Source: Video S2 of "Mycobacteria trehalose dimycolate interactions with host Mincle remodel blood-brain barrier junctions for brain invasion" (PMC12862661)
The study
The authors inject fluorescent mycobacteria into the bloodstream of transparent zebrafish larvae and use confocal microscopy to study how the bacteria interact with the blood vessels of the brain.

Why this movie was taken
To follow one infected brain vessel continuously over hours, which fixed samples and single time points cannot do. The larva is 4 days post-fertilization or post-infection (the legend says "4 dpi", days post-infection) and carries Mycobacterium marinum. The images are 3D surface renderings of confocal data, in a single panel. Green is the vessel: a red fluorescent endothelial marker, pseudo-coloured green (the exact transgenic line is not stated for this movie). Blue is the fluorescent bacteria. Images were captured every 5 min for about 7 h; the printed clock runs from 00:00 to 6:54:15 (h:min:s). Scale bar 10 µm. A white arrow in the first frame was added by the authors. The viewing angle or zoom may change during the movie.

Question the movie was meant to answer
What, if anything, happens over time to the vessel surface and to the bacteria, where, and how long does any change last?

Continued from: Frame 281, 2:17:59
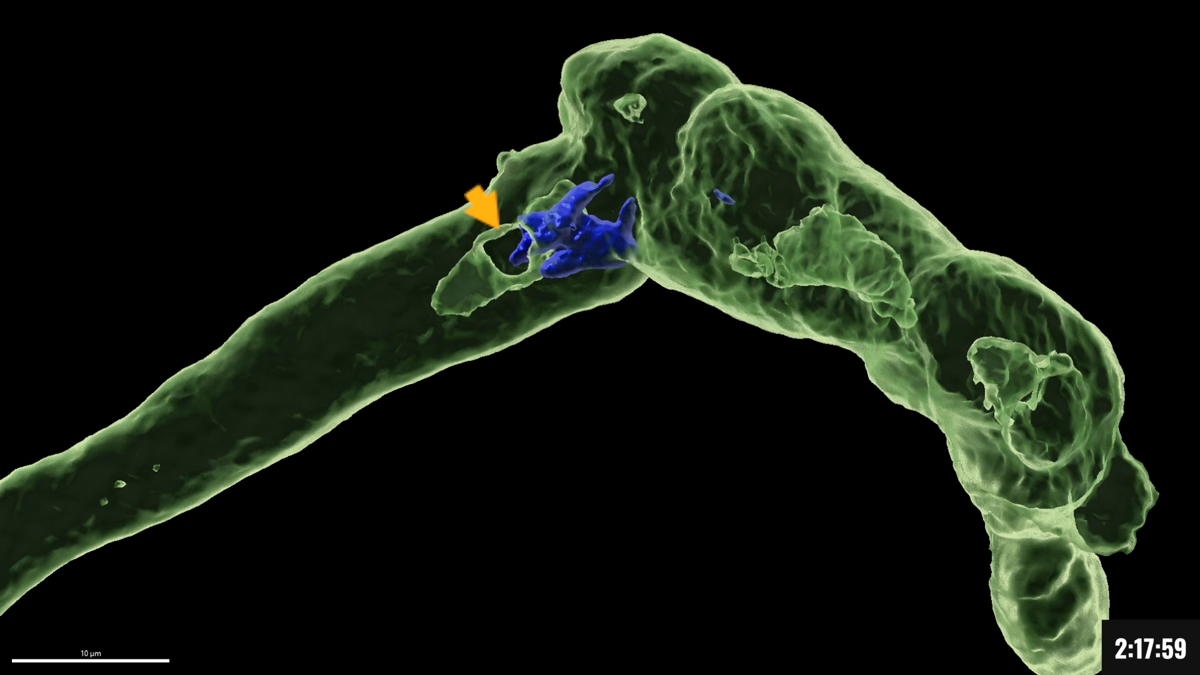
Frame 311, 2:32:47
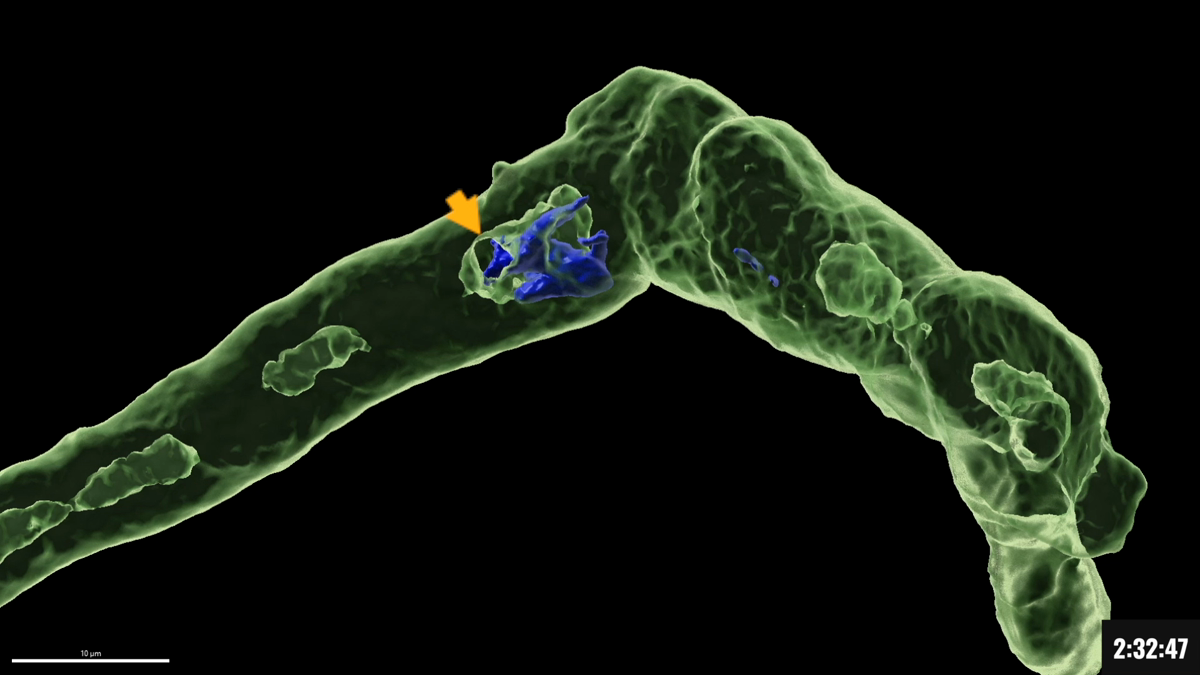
The endothelium at the arrowed end of the cluster narrows and re-forms its opening-like rim within 15 minutes. By 2:23 the roughly 3 µm gap is smaller and occupied by bacteria, by 2:28 only a pinpoint remains, and by 2:33 a rim about 3 µm wide again surrounds the bacterial tip. A pore that partly seals and reopens, or a membrane cup being reworked around bacteria, probably through actin, would both fit. The cluster keeps sliding into the straight arm, by about 1-2 µm more, and carries the active site with it, as if endothelium and bacteria are coupled. It stays about 8 µm long and within the vessel outline, so neither exit nor growth is shown.

Bacteria-free patches return in the straight arm, two reaching 7-8 µm by 2:33, as the arm widens from about 8.2 to 8.8 µm. This suggests that the lumen briefly refills. The patch beyond the crease splits, merges and shrinks to about 5 µm.

The small bacterial fleck there vanishes at 2:28, then two lie deeper in that bulge, consistent with movement or faint signal.

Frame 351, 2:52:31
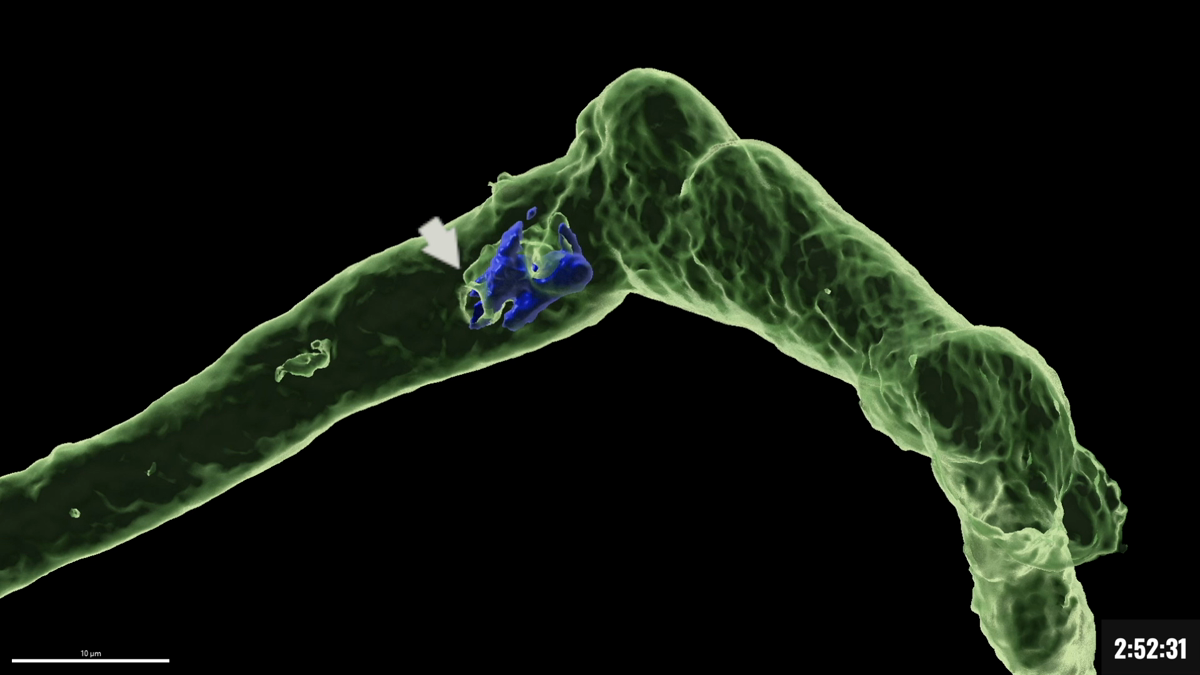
The endothelium keeps reworking its edge around the bacteria while the rest of the straight arm thins. The gap at the arrowed end is about 2 by 3 µm at 2:38, widens to roughly 2.5 by 4 µm within a broad ragged patch at 2:43, then contracts to about 1 by 2 µm and still frames bacterial tips at 2:53. It has lasted about 20 minutes while changing shape, as a pore or a membrane cup might. A second small hole appears mid-cluster at 2:43.

Beyond the crease, a bacteria-free patch swells to 8-10 µm, shrinks by 2:50 and is gone at 2:53, when the ring near the far end also disappears; only small remnants remain in the straight arm. The arm narrows from about 8.8 to 7.5 µm over the same time. Loss of open lumen explains those patches well, but not the rim that outlasts them.

The two flecks join into a short rod reaching the swollen patch's edge, then vanish by 2:50. Flow, uptake or dimming could explain this. The main cluster ends its slide by about 2:43, some 5-6 µm from where it lay at 2:00, and stays about 8 µm long within the vessel outline, so exit remains unproven.

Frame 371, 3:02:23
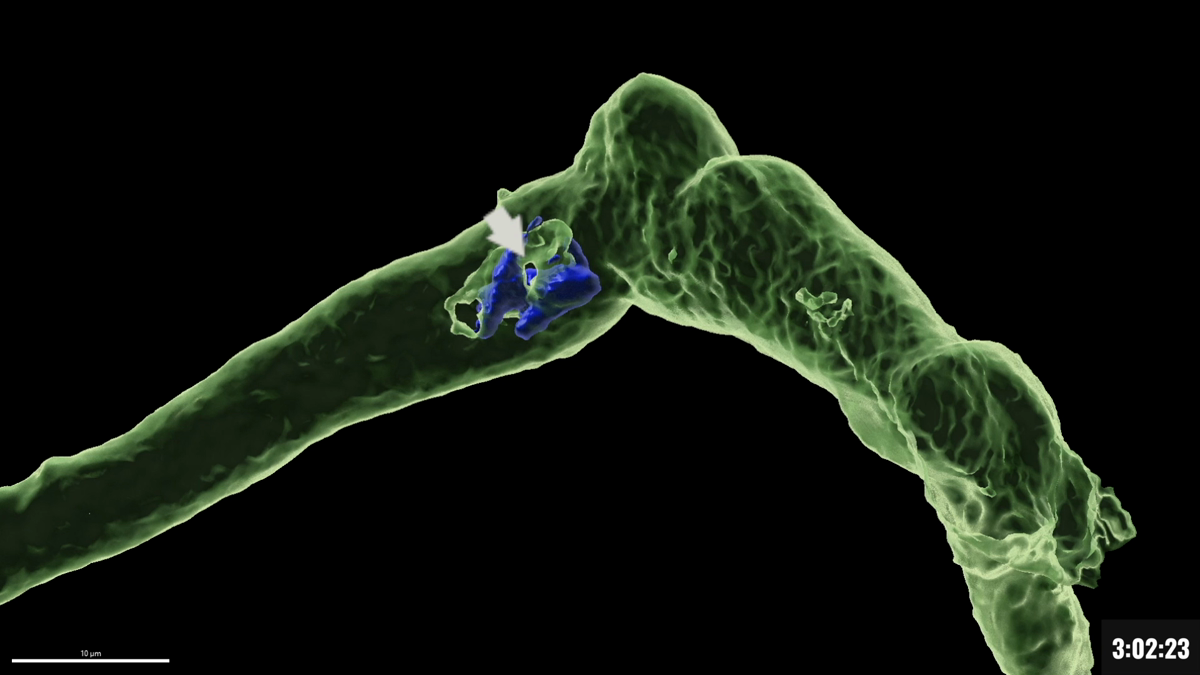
The endothelium closes its gap at the end of the cluster facing the straight arm, opens another mid-cluster, and then reopens the first. At 2:57 the end shows only a smooth marker edge, while a slit about 0.6 by 1.6 µm has formed between the bacterial lobes, where the authors' arrow has moved. By 3:02 a rim about 1.5-2 µm wide is back at the end, mostly empty with bacteria along its edge, and the mid-cluster opening, about 1 µm, still frames bacterial signal beside a folded loop. Several small pores in the wall, or membrane ruffling up between bacterial lobes, would both fit. Openings are therefore brief at any one spot, while the membrane around this cluster stays active for at least half an hour.

Bacteria-free patches return at 2:57, including one about 7 µm across beyond the crease and two small rings in the far bulge. By 3:02 most are gone, and the largest is reduced to fragments, so the rest of the vessel also changes within minutes.

The cluster remains about 8 µm long, its lobes fuller, probably through regrouping. It stays within the vessel outline, so exit remains unproven.

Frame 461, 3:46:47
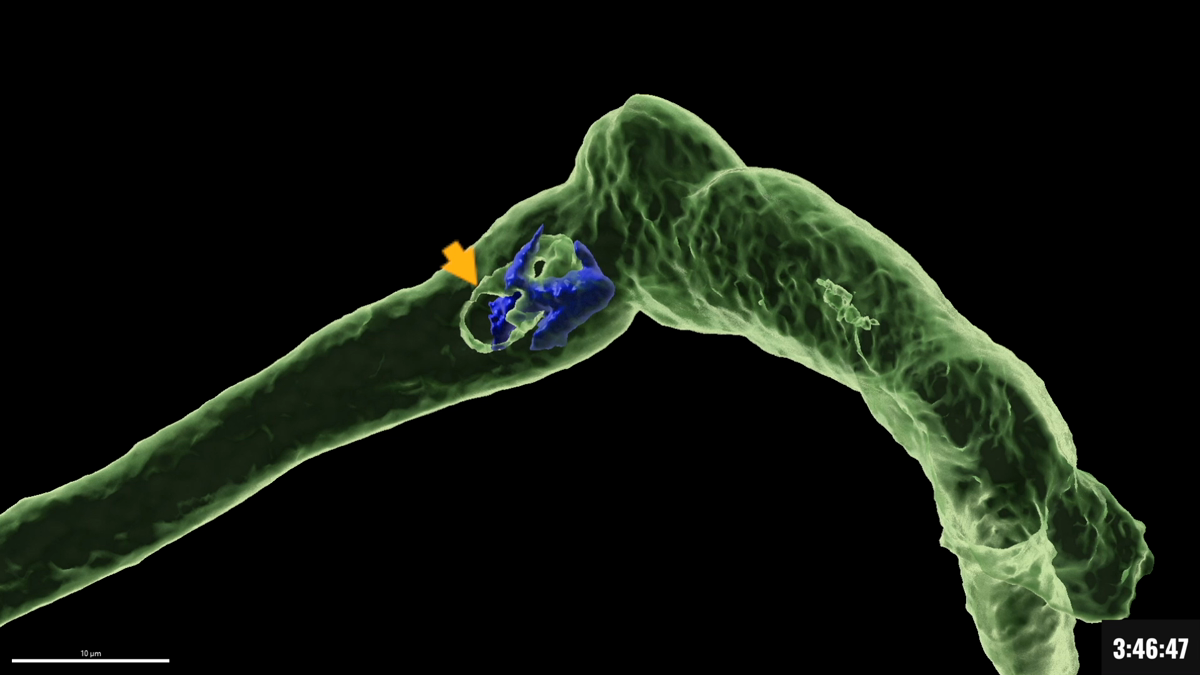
The endothelium at the end of the bacterial cluster facing the straight arm nearly seals and then opens wider than before. The gap is 1-2 µm at 3:07-3:12 and a pinpoint by 3:17. At 3:22 it reopens abruptly as a ragged opening, with a second about 2 µm wide over the middle of the cluster, both exposing bacteria. It stays open at every later time point, reaching about 4 µm at 3:42 and forming a smooth ring 3-4 µm across at 3:47, with bacteria along its inner edge. Rounding of a ragged margin could reflect tension around an opening, or a membrane cup spreading. A smaller gap, about 1 µm, sits in the marker loop over the cluster, which remains about 8 µm long and within the vessel outline.

A bacteria-free patch beyond the crease comes and goes between about 3:09 and 3:42, then collapses to fragments, and the bulge patch disappears too. The straight arm has thinned to about 6.7 µm and has lost its large patches, suggesting that little open lumen remains there.

The far-end flap grows into a closed, blunt lobe about 9 µm long, either a branch stump or broad protrusion, or a neighbour whose signal is recovering.

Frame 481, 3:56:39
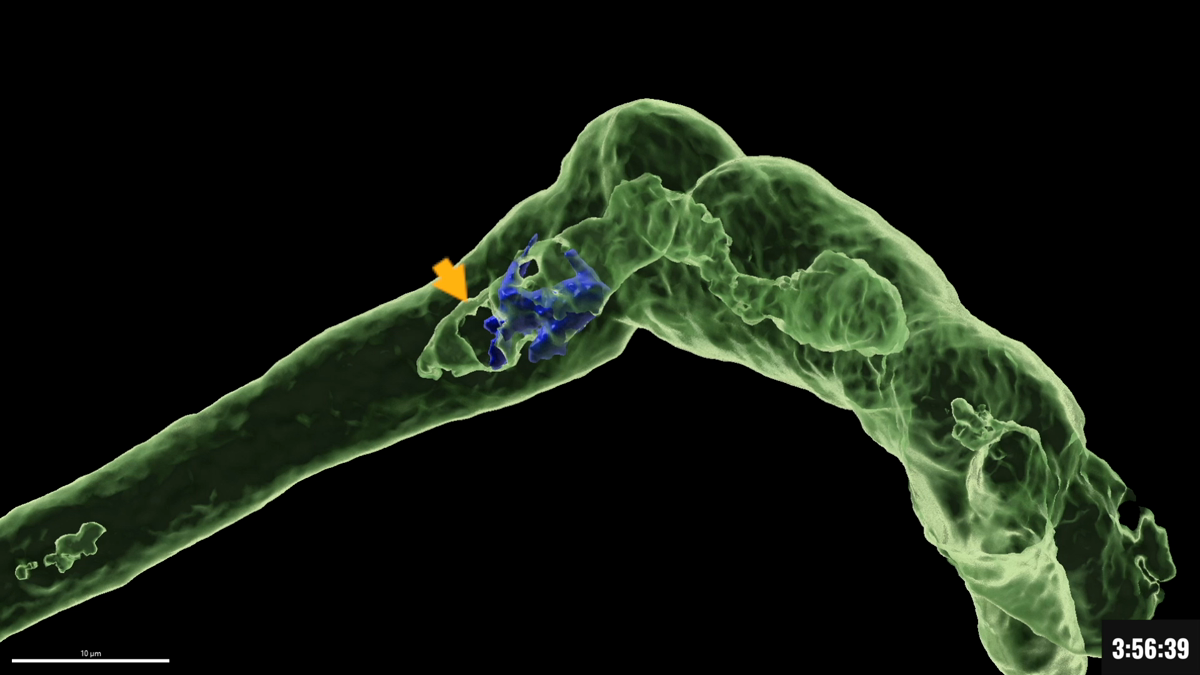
The vessel as a whole appears to distend for a few minutes while the endothelium beside the bacteria stays open. By 3:52 the smooth ring at the arrowed end becomes a pointed, ragged rim. By 3:57 it is about 5 µm long, with a dark gap about 2.5 µm wide next to the bacteria; the mid-cluster gap also persists. A pore margin or membrane cup pulled along the vessel would fit.

In the same steps, bacteria-free patches appear in both arms. The one beyond the crease swells to about 7 µm and joins, through a narrow neck and the bend, a band reaching the cluster. The straight arm widens from about 6.7 to 7.5 µm and the vessel beyond the bend from 10 to 12 µm. A tube-like course that appears as the vessel widens strongly suggests that the patches are the inner, luminal surface, seen only where the lumen is open. The bacteria sit at one end of this cavity, so their rim may partly be luminal surface too, and exit remains unproven.

The cluster stays about 8 µm long but looks more broken up, partly behind marker. The far-end lobe turns ragged and gapped, weakening my case for a stable protrusion.

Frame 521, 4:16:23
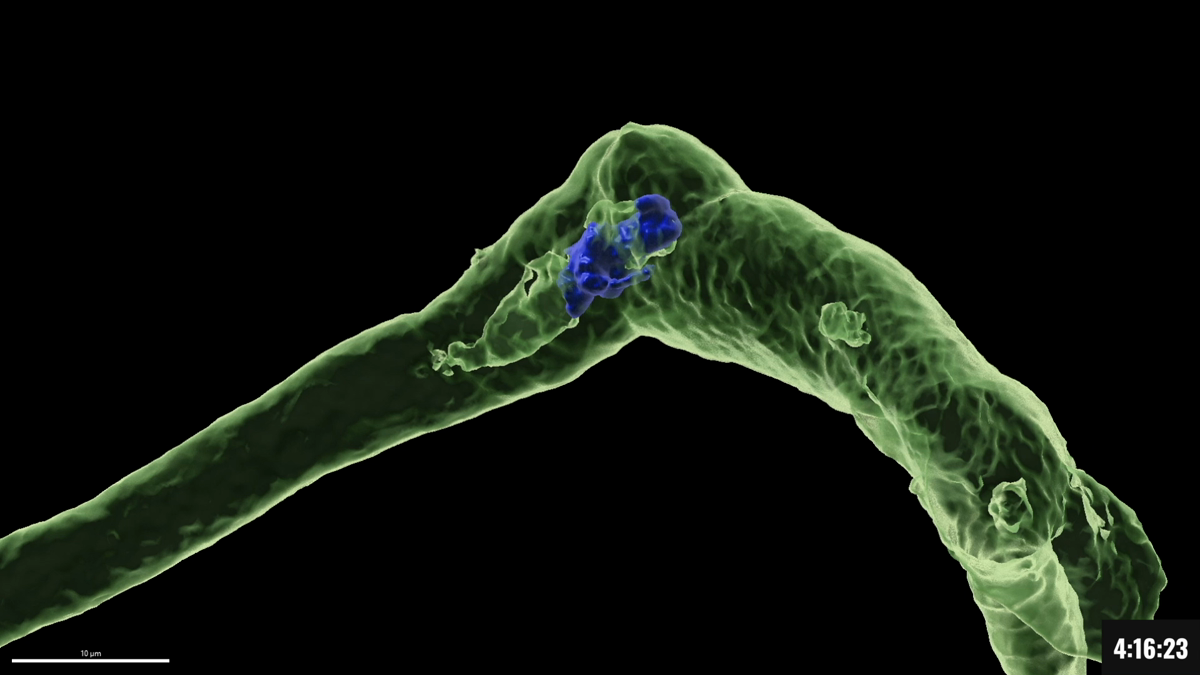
The bacteria jump back toward the bend, and the endothelium they leave behind closes. The dark gap stays 2-3 µm wide with bacteria on its edge until the 4:06 time point, so this opening, though changing shape, has lasted about 45 minutes since 3:22. In the next, by 4:12, the whole cluster sits about 6 µm closer to the bend while the vessel barely moves, almost undoing its slide into the straight arm after 2:00. A hole of about 1.5 µm remains where the gap was, now some 5 µm from any bacteria, and a second of about 1.3 µm opens at the cluster's new margin. By 4:16 the first hole is gone, leaving a tapering marker band, with a narrow slit nearer the bacteria.

*M. marinum* is non-motile, so flow, an unlabelled phagocyte or moving endothelium probably carried the cluster as a unit. That the old hole outlived contact for one time point fits a pore resealing better than a cup held open by bacteria. The cluster is now about 10 µm long, with a rounded lobe in the bend, but still within the vessel outline.

The bacteria-free patch beyond the crease persists to 4:12, then shrinks to about 3 µm, so closure coincides with the vessel narrowing again. The far-end lobe looks smooth again, so its raggedness was brief.

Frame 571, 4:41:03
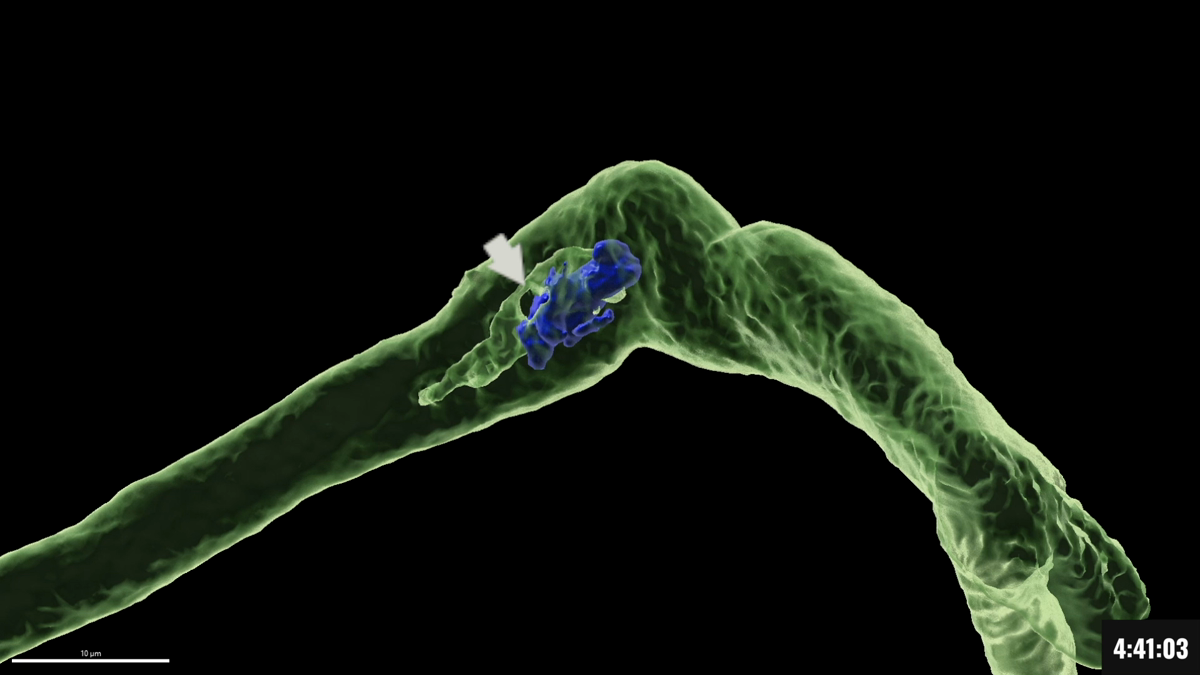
The endothelium next to the bacteria opens its surface again, so the closure I described at 4:16 was brief. At 4:21 the marker band trailing the cluster contracts into a rounder patch with no more than a pinpoint hole. By 4:28 small loops and holes reappear where it meets the bacteria, and by 4:37 a larger dark gap borders them. At 4:41 that gap is a crescent about 1 by 2 µm, with bacteria along one edge. A resealed pore reopening, or membrane lifting into a cup, would both fit. At 4:32 holes of 1-1.5 µm also open at the band's far tip, several micrometres from bacteria, so the membrane perforates beyond the contact zone.

The bacteria drift back about 4 µm toward the straight arm between 4:21 and 4:37, more gradually than they left, suggesting that they and the remodelling endothelium are physically linked, though flow or an unlabelled phagocyte could also carry them.

The bacteria-free patches vanish at 4:21, return and swell by 4:32 as the straight arm widens from about 6.6 to 7.2 µm, then vanish again at 4:41, while the band beside the bacteria persists throughout. That favours a structure tied to this site over lumen changes alone. The bacteria remain within the vessel outline, so exit is still unproven.

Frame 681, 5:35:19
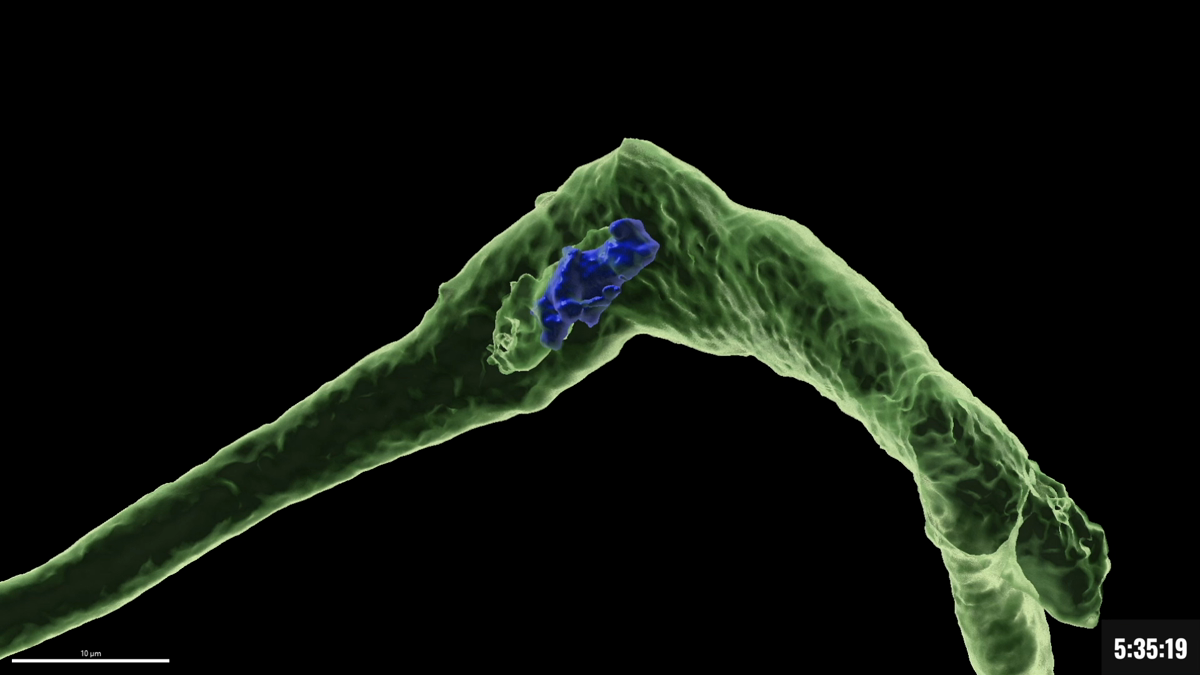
The endothelium beside the bacteria goes through another cycle of opening and closing. The crescent gap shrinks to pinholes by 4:50 and is essentially closed at 4:55-5:00, when the trailing band has become a smooth patch about 5 µm wide. At 5:01 it opens abruptly as a ragged gap about 2 by 3.5 µm exposing the bacteria. By 5:08 it is a slit about 1 by 4 µm; it shortens to about 2 µm at 5:18, lingers at about 1.5 µm at 5:21, and is gone at 5:26 and 5:35. A second hole of about 1 µm comes and goes in the patch, just off the bacterial edge, at 5:11 and 5:21. The patch ends smaller, with only pinholes and then small ragged loops at the edge away from the bacteria.

Recurrence at the same bacterial margin fits a pore that reseals or a membrane cup that lifts and retracts, probably through actin.

The straight arm thins from about 6.5 to 5.3 µm and holds no large patches, so its lumen is probably collapsing while the bacterial segment stays near 10.5 µm. The cluster stays near the bend, about 10 µm long and within the vessel outline, with no visible exit or obvious growth. The crease beyond the bend flattens by 5:00, so the constriction was reversible.

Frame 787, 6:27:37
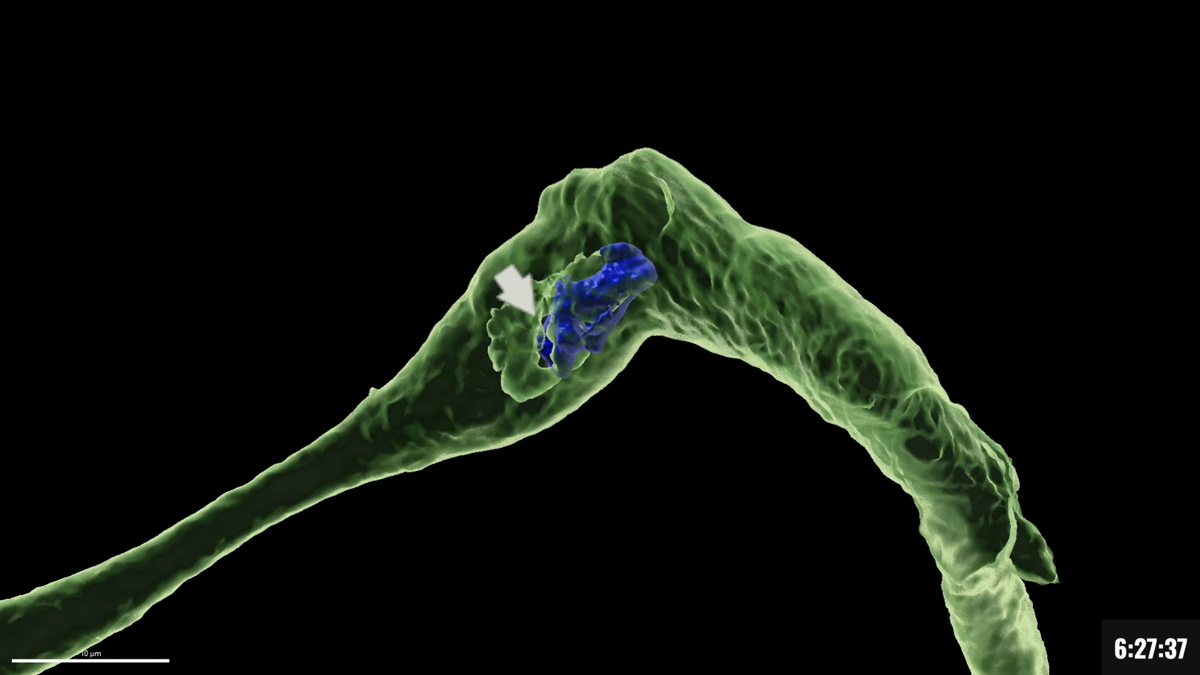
The endothelium beside the bacteria goes through further opening cycles. A hole of about 1 µm is present from 5:41 to 5:50, set in the marker patch and separated from the bacteria. It is closed at 5:53 and 6:01, then holes of about 1 µm appear at 6:05 and one of 1-2 µm lies closer to the bacteria by 6:11. It becomes crescent-like by 6:16 and is almost shut at 6:21. By 6:26 a separate slit about 2 µm long opens at the bacterial margin itself, under the authors' arrow. Contact with bacteria is therefore not needed for each opening, which suits a transient pore in thin, remodelling endothelium better than a cup fitted around bacteria. The cluster stays about 10 µm long and within the vessel outline, with no visible exit.

The straight arm continues to narrow, as it has since the first hours: from about 5.3 µm at 5:35 to 3.5 µm now, with a sharp step around 5:55-6:00. The bacteria-filled segment stays near 10.8 µm. Reduced flow from partial blockage, or constriction, could cause this; uniform marker fading fits less well. The far-end lobe shrinks to a short spike, so it is retracting or losing signal, further weakening my stable-branch reading.

